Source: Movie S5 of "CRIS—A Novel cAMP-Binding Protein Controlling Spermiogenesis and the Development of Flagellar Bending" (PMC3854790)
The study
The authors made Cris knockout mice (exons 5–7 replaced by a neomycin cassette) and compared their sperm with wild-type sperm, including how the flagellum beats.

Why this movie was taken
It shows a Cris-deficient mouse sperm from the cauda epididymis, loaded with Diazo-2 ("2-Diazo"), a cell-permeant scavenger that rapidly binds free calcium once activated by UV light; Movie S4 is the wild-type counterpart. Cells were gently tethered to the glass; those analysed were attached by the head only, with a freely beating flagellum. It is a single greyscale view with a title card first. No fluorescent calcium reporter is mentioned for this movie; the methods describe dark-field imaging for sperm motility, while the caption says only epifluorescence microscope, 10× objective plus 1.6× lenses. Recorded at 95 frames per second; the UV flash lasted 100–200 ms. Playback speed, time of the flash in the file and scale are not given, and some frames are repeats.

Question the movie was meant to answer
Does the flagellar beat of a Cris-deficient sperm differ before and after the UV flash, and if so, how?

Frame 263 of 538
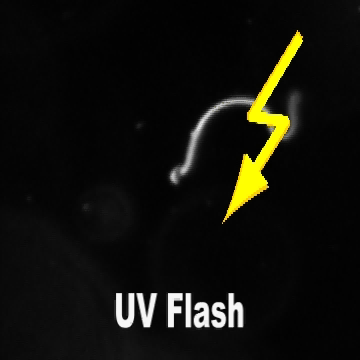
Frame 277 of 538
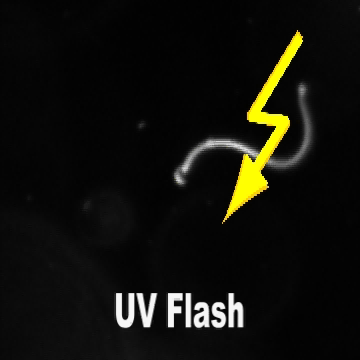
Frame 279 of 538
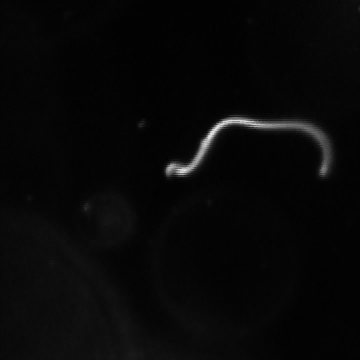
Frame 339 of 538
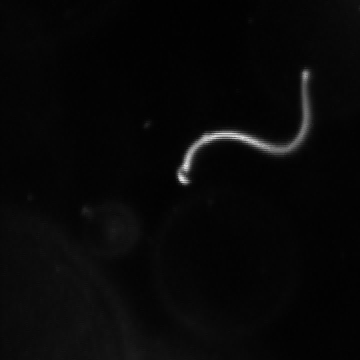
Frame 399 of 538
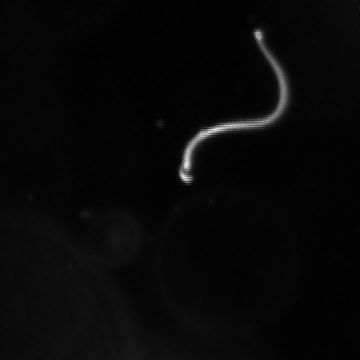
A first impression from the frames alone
The calcium chelator removes only one of the two opposing bends, within a beat, and overshoots to a reversed bias. Seen in frames: before the flash the base makes a deep bend away from the head's hook (240, also 107). From 267 on that bend is shallow, while the toward-hook arch keeps its depth (267, 307, 321, 339, 361). My notes measured about 130 falling to 20-40 degrees for one bend and about 75 going to 80-85 for the other. Established: Diazo-2 lowers free calcium after UV, and calcium can bias bends. Inference: calcium here drives mainly one side's sliding and does not set overall amplitude. Its removal uncovers an opposite bias that does not need this calcium, instead of giving a symmetric beat. The notes record a nearly symmetric wild-type beat after the flash, so the leftover toward-hook bias could be a structural or cAMP-related effect of losing CRIS.

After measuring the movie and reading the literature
Calcium loss shrinks mainly one base bend
In the two mouse sperm filmed (one mutant, one normal), a light flash that makes a trapped chemical mop up calcium was followed by a large loss of the tail-base bend away from the head's hook and little change in the opposite base bend, although farther along the tail the opposite bend shrank as well.

What cannot be tested comes first. The movies hold one Cris-deficient and one wild-type cell, with no UV-only control and no calcium signal. What follows is seen in 2 of 2 cells; that calcium loss is the cause is inferred.

A mouse sperm tail beats with two opposing bends. In the mutant, the bend away from the head's hook dominates before the flash. I asked whether activating the chelator flattens both or one. Tracing nearly every frame, with the visible hook giving the sign, I found that in the proximal third the away-from-hook peak falls from 141 to 38 degrees, while the toward-hook peak is 75 before and 79 after. The mean moves from -39 to +29 degrees. The next sampled beat is already changed, though the mutant file keeps only one bright frame, so a cut there is possible. Length and hook side do not change. The observation is confirmed.

Recovery is informative: the away-from-hook bend regrows from 34 to 71 degrees, while the toward-hook bend stays at 75-84. Wild type repeats the proximal pattern: 73 to 25 degrees away from the hook, 38 to 31 toward it. The one-sided loss is therefore not a mutant property.

Several measurements go against a simple one-sided rule. The wild-type toward-hook fall, though small, is significant. Beyond s125 the toward-hook bend falls in both cells (102 to 66 in the mutant, 64 to 16 in wild type), though many wild-type frames touch the image edge. Peak local curvature on the away-from-hook side falls in the mutant but not in wild type. In the paper's Fig. 6H about five mutant cells did not lose away-from-hook asymmetry. So the pattern belongs to the tail base, and may not hold in all cells.

The interpretation splits. A mainly one-sided calcium action near the base is plausible. That losing CRIS uncovers an opposite bias is not supported: wild type shifts the same way, the mutant's bias fades, and the mean of 22 mutants does not reverse (Fig. 6G).

The paper reports the fall and recovery of net asymmetry and plots a slight reversal in one mutant (Fig. 6F); the passages read do not separate the bends. In demembranated ascidian sperm, calcium is already known to favour one bend over the other, and separate calcium routes to the two bends had been proposed in mouse. What is new is a separate measurement of the two bends in one live cell per genotype. Applying it to the authors' 46 recordings would settle whether it generalises.

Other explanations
1. General fall of amplitude plus a shift of the mean that happens to cancel on the hook side of the proximal third. About 25%. For: distal toward-hook bends fall in both cells. Against: the cancellation persists through the mutant's recovery.

2. UV or heat effect without chelation. About 10%. No control found. Against: calcium falls after the flash (Fig. 6E), and the cell with the longer recorded flash changed less in absolute degrees - weak, as the cells started differently.

3. Roll or tilt swapping sides. Under 3%. Against: hook side and length.

4. Passive ceiling on the toward-hook bend. About 20% as a contributor. For: narrow spread after the flash (SD about 4). Against: it rises to 83 late in the mutant.

5. Overshoot is cell-to-cell variation. About 65% as the explanation of the reversed bias. For: Fig. 6F mutant dips only to about -0.1 rad, Fig. 6G mean stays positive, Fig. 6H is widely scattered.

6. CRIS-specific structural or cAMP bias. About 10-15%, untested.

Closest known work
Nearest: PMC3854790 (opened, source) - same experiment; reports loss and recovery of net asymmetry. Left as new: measuring the two bends separately, in one cell per genotype.

PMC10061002 (opened in passages): demembranated Ciona sperm; initial bend is reverse in 90.9% at low calcium and principal in 81.9% at high calcium, with calcium/calaxin suppressing the reverse bend. Same: calcium favours one of two opposing bends. Differs: calcium restrains the reverse bend there; other species; not acute removal in a live beating cell.

PMC4354980 (opened in passages): mouse shear-angle asymmetry, no chelation result there. PMC6357160, PMC9502204, PMC8536318 (no match for 'hook'): no matching result in the passages searched. PMC11178939 (listing only): zebrafish calaxin.

The mouse pro-/anti-hook calcium-pathway study is known only through the source's ref. 35. From memory, untested: calcium moving midpiece curvature from one side to the other in demembranated rat and bull sperm; if so, the one-sided and reversed bias is older still.

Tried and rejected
- Roll or tilt.
- Choice of arc window: the loss is mainly on the anti side in every window within s 12-85, but NOT beyond s125, nor in wild type at s75-125; my first draft left out the most distal segment.
- Repeated frames: none after the title. A cut at the mutant flash cannot be excluded: one bright frame although 100-200 ms is stated and S4 has five.
- Mutant-only effect: rejected, wild type shows it.
- Reversed bias as a general mutant trait: not borne out by Fig. 6G.
- Peak local curvature as a second measure: agrees in the mutant, does not agree in wild type.
- Times in seconds: not used, file frame rate not established.

